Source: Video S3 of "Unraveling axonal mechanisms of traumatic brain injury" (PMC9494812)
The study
The authors grow human neurons, differentiated from neural stem cells of the H9 embryonic stem cell line, and build a microfluidic system in which fluid flow stresses axons, so that the immediate response of axons to injury can be filmed and analysed.

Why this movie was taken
It is part of the characterisation of the neurons before they are used for injury experiments. It shows a culture at day 40 of neuronal maturation (DIV40), loaded with the calcium dye Fluo-4 AM (grey, brighter when intracellular calcium rises). No injury or drug is mentioned for this movie. It is a single panel, confocal live imaging with excitation at about 480-489 nm. The printed clock runs from 0.0 to 119.0 s over 120 frames, 1 s apart, matching the 1 fps in the caption (the methods give 2 fps for 60 s for this type of recording). Scale bar 50 µm. Individual cells and projections are not labelled.

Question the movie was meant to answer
What does the intracellular calcium signal do over time in neurons at this stage of differentiation, and where in the field?

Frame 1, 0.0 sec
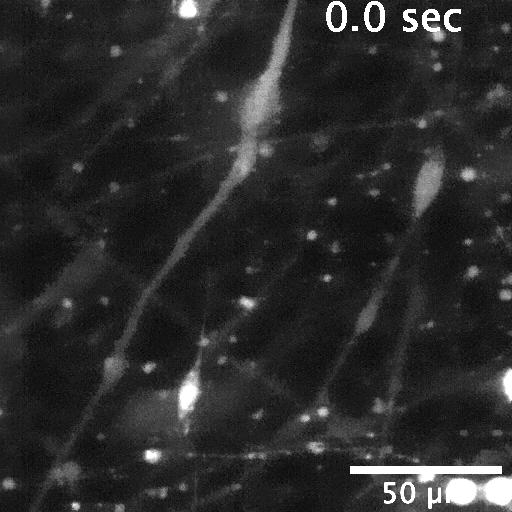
These human neurons, 40 days into maturation, form a loose network of slender cell bodies and long neurites, and Fluo-4 in their cytosol reports free calcium. Neurons at rest hold cytosolic calcium near 100 nM, far below the level outside. When a neuron fires, voltage-gated channels typically let calcium in within milliseconds, sometimes joined by transmitter receptors or release from the ER; pumps and exchangers then clear it over seconds. At one frame per second the movie can catch these slow transients but not single spikes. With no stimulus mentioned, it asks whether the cells generate calcium activity on their own, and whether it stays in one cell or spreads.

At the start, one large neuron shows an even, moderate signal from its spindle-shaped soma along a thick process with local swellings, and a bipolar-looking cell beside it is similar, so both are probably near baseline. A small spindle-shaped cell between their processes is much brighter, and its fine process is visible. It may be in mid-transient, but heavier dye loading or a stressed cell with lastingly high calcium would look the same. Fluo-4 is not ratiometric, so only change over time can separate these. The scattered bright spots could be varicosities, dye trapped in organelles, or debris.

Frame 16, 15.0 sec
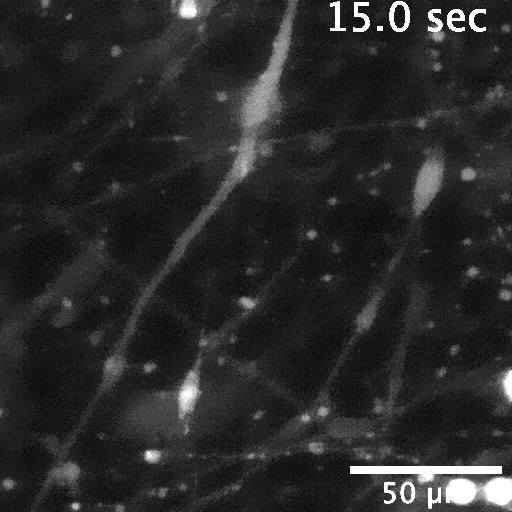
The small bright cell loses Fluo-4 signal, but the loss is not private to it. Its soma fades without a second rise from a partly saturated start to clearly dimmer by 15 s, though it is still the brighter of the in-focus somata. Its tapered upper end, which is not saturated at the start, falls by about a quarter, and the scattered spots across the field fall by about a fifth over the same time. Calcium clearance by pumps (PMCA, SERCA) and Na+/Ca2+ exchange after a burst or ER release would look like this in one cell. It would not dim unconnected spots in step, so a shared cause such as a focus shift or bleaching of bright structures near one plane is more likely. A private calcium fall inside it cannot be excluded.

The large neuron and its bipolar-looking neighbour hold nearly steady in soma and process, which argues against general bleaching of the dye. Neither shows a transient, so if the small cell did hold raised calcium, it has not visibly spread to them.

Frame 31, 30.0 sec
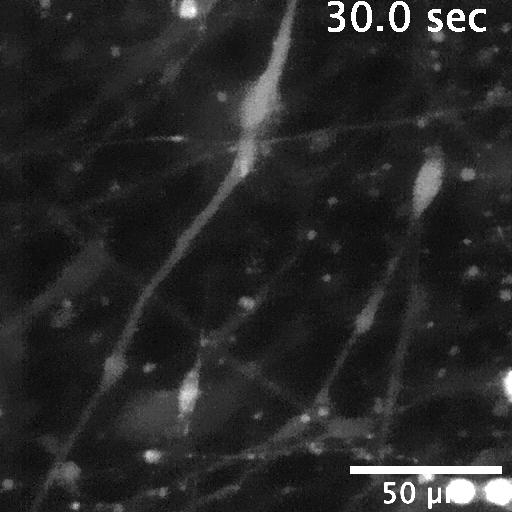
The small cell keeps losing Fluo-4 signal without a rebound, and by 30 s its soma is only modestly brighter than its neighbours. Spots elsewhere in the field keep pace: both they and the cell's tapered end are now about 40% below their starting level, and many of the faintest spots are gone. If this were calcium clearance, recovery lasting 30 s would be far too slow for a spike and would suggest a large load or a leak in a stressed cell. The shared time course makes that reading unnecessary.

The focal plane seems to be drifting. Thin neurites, including the one crossing beneath the large neuron, change in clarity while the spots fade, with no wave seen travelling along any process. A short neurite segment beside the large soma brightens, which could be calcium or focus.

The large neuron and its bipolar-looking neighbour remain close to flat. No transient starts in either soma, so no spontaneous or synchronous firing is evident so far, though brief single spikes could be missed.

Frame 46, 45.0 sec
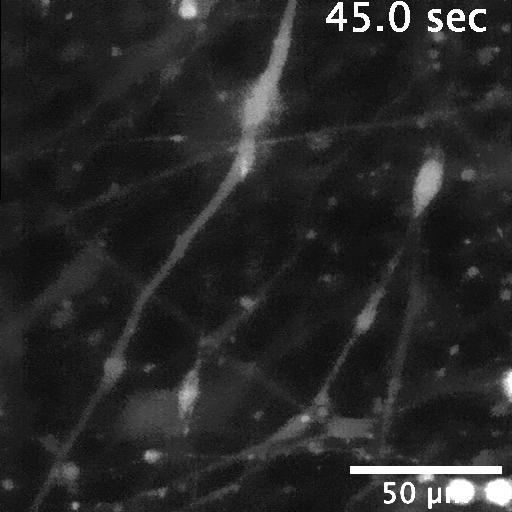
The bipolar-looking neuron begins a slow Fluo-4 gain. Its soma brightens by about 15% between 30 and 45 s, and the swelling on its process by about 25%, with no sharp onset. Slow calcium entry or release could do this, but a thick soma moving nearer the focal plane would too. Its size and edge sharpness hardly change, and Fluo-4 alone cannot separate the two. A burst of spikes is a poor fit, because it should rise within a frame or two and then fall.

The small cell dims only a little further and is now close to the bipolar soma's brightness. A fall that slows toward a resting level is what pumps and exchangers would produce, yet the scattered spots go on fading alongside it. The bundle where the bipolar cell's process joins other fibres becomes clearer over several seconds, probably because it is coming into focus.

The large neuron stays nearly flat. Forty-five seconds without an abrupt transient suggests sparse or absent spontaneous bursting here, although single spikes could be missed.

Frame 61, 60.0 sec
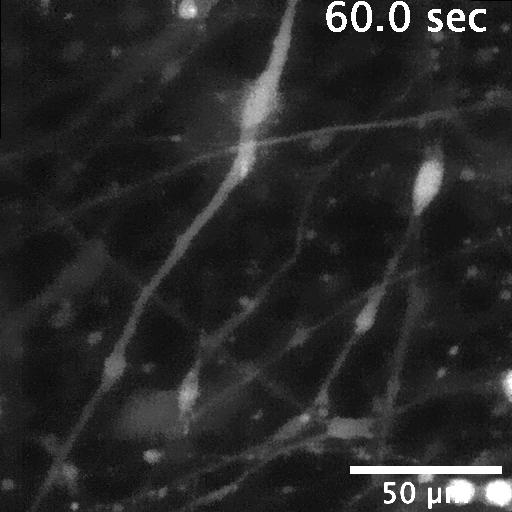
The network shows no abrupt calcium event over these 15 s. Instead, thin neurites that were faint or invisible emerge, mostly after about 52 s: the fibre crossing the large neuron, a kinked process leading toward the small cell, and a beaded fibre crossing the bipolar-looking cell's process. That process also becomes continuous with its soma. The clearest stretch of the crossing fibre narrows by about a quarter as it brightens over several seconds, while many spots soften. Narrowing points to a fibre entering focus, since calcium would brighten a fibre without thinning it. The lack of a travelling front says little either way, because a spike crosses the field within milliseconds. A slow calcium rise in addition cannot be excluded.

The bipolar soma gains about another 15%, and the large soma starts a smaller rise of about 7%. Both climb smoothly, which suggests slow calcium gain or better focus rather than firing. The small cell dims slightly further, to below the bipolar soma, still in step with a moving plane.

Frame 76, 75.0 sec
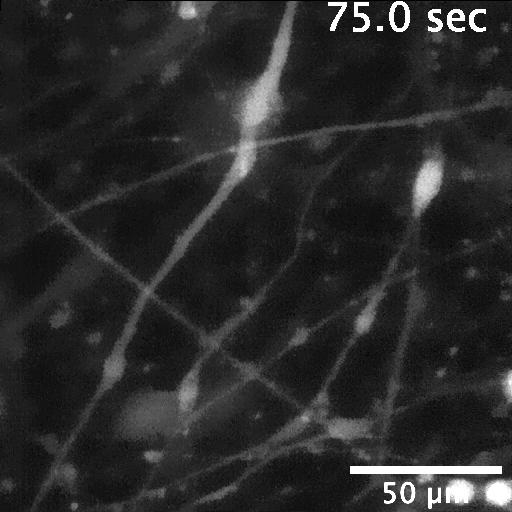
One long, thin neurite, running diagonally across the large neuron's process and past the small cell toward the fibre bundle, is the first real candidate for calcium activity. It is barely visible at 60 s and gains slowly until about 70 s. The roughly 60 µm that crosses the large neuron's process then brightens sharply within about two frames, near 72–73 s, while the stretch past the small cell is only partly up by 75 s and still fuzzy. A train of spikes could lift calcium along the first stretch this abruptly, but it should have lifted the rest in the same frame.

Focus competes strongly, because much of the first stretch becomes markedly narrower as it brightens. The fibre crossing the large neuron near its soma also gains modestly. A later fall, with neighbouring fibres still sharp, would favour calcium.

The bipolar-looking and large somata each climb smoothly by about another 10%, with no step when the neurite brightens. Any activity in it has therefore not visibly recruited the cells it passes.

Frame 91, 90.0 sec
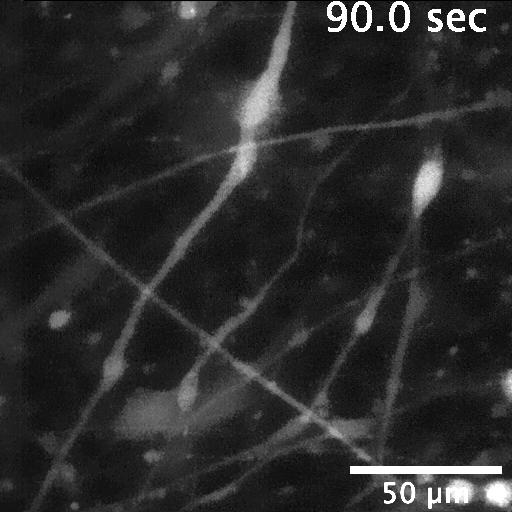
The diagonal neurite completes its rise in stages. Its stretch from the small cell to the fibre bundle, still dim and fuzzy at 75 s, brightens at about 78–79 s and peaks near 82–84 s with swellings standing out, then eases only slightly by 90 s. This is about 6 s after the stretch at the large neuron's process, which has already settled somewhat.

Spike-driven calcium entry should act almost simultaneously along the axon, so the delay argues against a single burst. Slow ER release spreading along it would need to cross the middle of the fibre at roughly 7 µm/s, yet each end brightens nearly all at once, which a steady wave would not do. A bent or tilted fibre entering the focal plane piece by piece fits better, and the late stretch does narrow as it brightens. Its brightness still more than doubles while its width changes little, so an added calcium rise remains possible. The swellings may be varicosities, and more dye-filled volume alone would make them brighter.

The bipolar soma has levelled off, while the large soma still creeps up. A second process converging on the bipolar cell and the blurred process below the small cell also brighten slowly, without any shared step, so network recruitment is not seen.

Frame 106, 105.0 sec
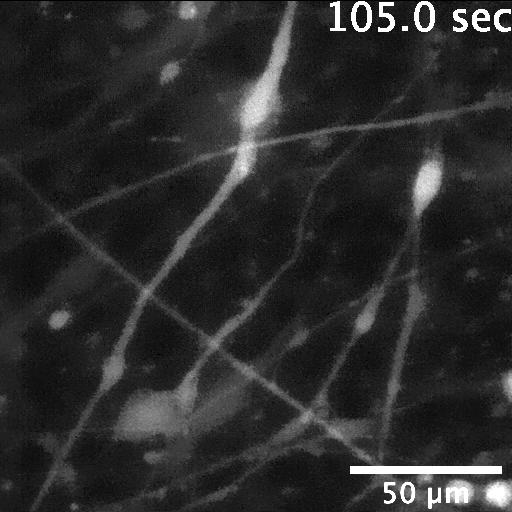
The far part of the diagonal neurite, from the small cell to the fibre bundle, loses nearly a fifth of its Fluo-4 signal between 90 and 105 s, without widening and while the kinked neurite crossing it stays sharp. This meets the test I set at 75 s, and pumps and exchangers clearing calcium would do it. The stretch at the large neuron's process hardly changes, so the fibre is not simply leaving focus in the order it entered. The test still does not settle it: other fibres and somata here change brightness at nearly constant width, so width is a weak guard against focus, and bleaching could also contribute.

Drift is still under way. The blurred structure beside the small cell becomes brighter and better defined, like a larger soma coming into view. The small cell loses its separate rounded end and tapers into it, so it may be the base of that neuron's process rather than a cell, and its early fade could be partly optical.

The bipolar soma holds its new level, the large soma rises by nearly another tenth, and the second process converging on the bipolar cell gains about a quarter. None of them changes abruptly, so shared network activity is still not seen.

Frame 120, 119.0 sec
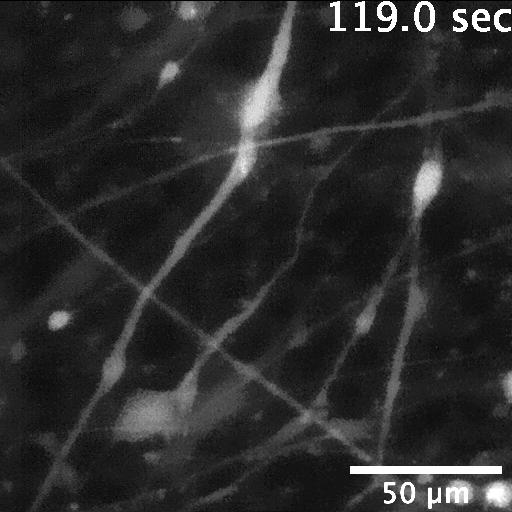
The far part of the diagonal neurite keeps losing Fluo-4 signal gently, ending about 40% below its peak, while the part at the large neuron's process holds or gains slightly. The two are now closer in brightness, as clearance of a local calcium load would leave them. The decline is slow, though. In cultured pig sensory neurites, spike-evoked calcium signals decay with time constants of about 1.6 and 7–8 s [PMC4583387], so a single finished burst fits poorly; prolonged release, bleaching or focus remain open. Drift clearly continues: the beaded fibre fades, while two small bright bodies show tapered ends or a fine process and so are probably cellular rather than loose debris. The larger soma beside the former "small cell" gains a little more and then levels off, which fits a plane shift better than a transient.

The two main neurons do not end as they began. The bipolar-looking soma is about half brighter than at 0 s, having risen mainly between 25 and 75 s, and the large soma about a third brighter, mainly between 45 and 105 s. Both are now on plateaus. Such smooth, staggered rises could be slow calcium gain or better focus; they are not spikes. Over two minutes this field gives no unambiguous transient and no network-wide burst, but brief or weak spikes could have been missed.

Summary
Neurons hold cytosolic calcium low with pumps and exchangers. Firing normally lets calcium in within milliseconds, and clearance takes up to seconds. Fluo-4 reports the balance, though focus and dye volume also affect its signal.

In these uninjured DIV40 human neurons, no soma shows an abrupt rise and decay. Two do brighten slowly: the bipolar-looking soma by about half, mainly between 25 and 75 s, and the large soma by about a third, mainly between 45 and 105 s. Both then hold. This could be slow calcium gain or a better focal plane; the different timing argues against one field-wide change in illumination.

The small bright body fades throughout, mostly before 45 s, but unconnected spots across the field fade in step with it over that time, so the loss is probably not private calcium clearance. By 119 s it tapers between a larger soma and the kinked neurite. A diagonal neurite brightens at about 72–73 s where it crosses the large neuron's process and about 6 s later toward the fibre bundle. The later part then loses about 40% by 119 s, without recruiting its neighbours. Fibres that narrow as they brighten, while spots blur, show that focal drift contributes strongly.

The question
The movie answers this partly. The Fluo-4 signal changes slowly and locally: it falls in the small bright body (0, 30 and 60 s), rises and then falls in the far part of the diagonal neurite (60, 90 and 119 s), and grows in the bipolar soma (30 to 75 s), the large soma (60 to 105 s), the larger soma beside the small body (60 to 119 s) and a second process converging on the bipolar cell (75 to 119 s). I saw no sharp somatic transient and no synchronous burst, so the movie does not demonstrate spontaneous firing, which other stem-cell-derived human neurons do show at 37 days [PMC7253531]. It does not rule firing out either, because 1 fps and weak signals could hide single spikes, and focal drift prevents the slow changes from being assigned to calcium.

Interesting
1. The large neuron's and bipolar cell's processes carry swellings that stay in place for two minutes. The bipolar cell's swelling brightens smoothly between about 25 and 52 s, slightly ahead of its soma, but neither shows an abrupt focal surge. They could be varicosities, branch points or overlying cells. I am fairly sure they persist, but not of their identity. This matters because swellings are also read as axonal injury. Tau, MAP2 and nuclear staining would identify them.

2. The diagonal neurite's far stretch rises in a few seconds and then declines over more than 30 s without widening, while its near stretch holds. That could be a slow axonal calcium event such as ER release. My confidence is low, because the rise came with narrowing and in two nearly simultaneous pieces, as a bent fibre entering focus would give. Fast z-stacks with a calcium-insensitive dye, then tetrodotoxin or ER-store depletion, would separate these.

3. The kinked neurite, small body and larger soma appear joined by 119 s. They may be one neuron, or the early bright body may have overlain the base of its process at another depth. Continuity of the neurite with the larger soma is moderately likely; early calcium confined to the process base is speculative, since the fade was shared with distant spots. Single-cell dye filling and volumetric ratiometric imaging would test both.

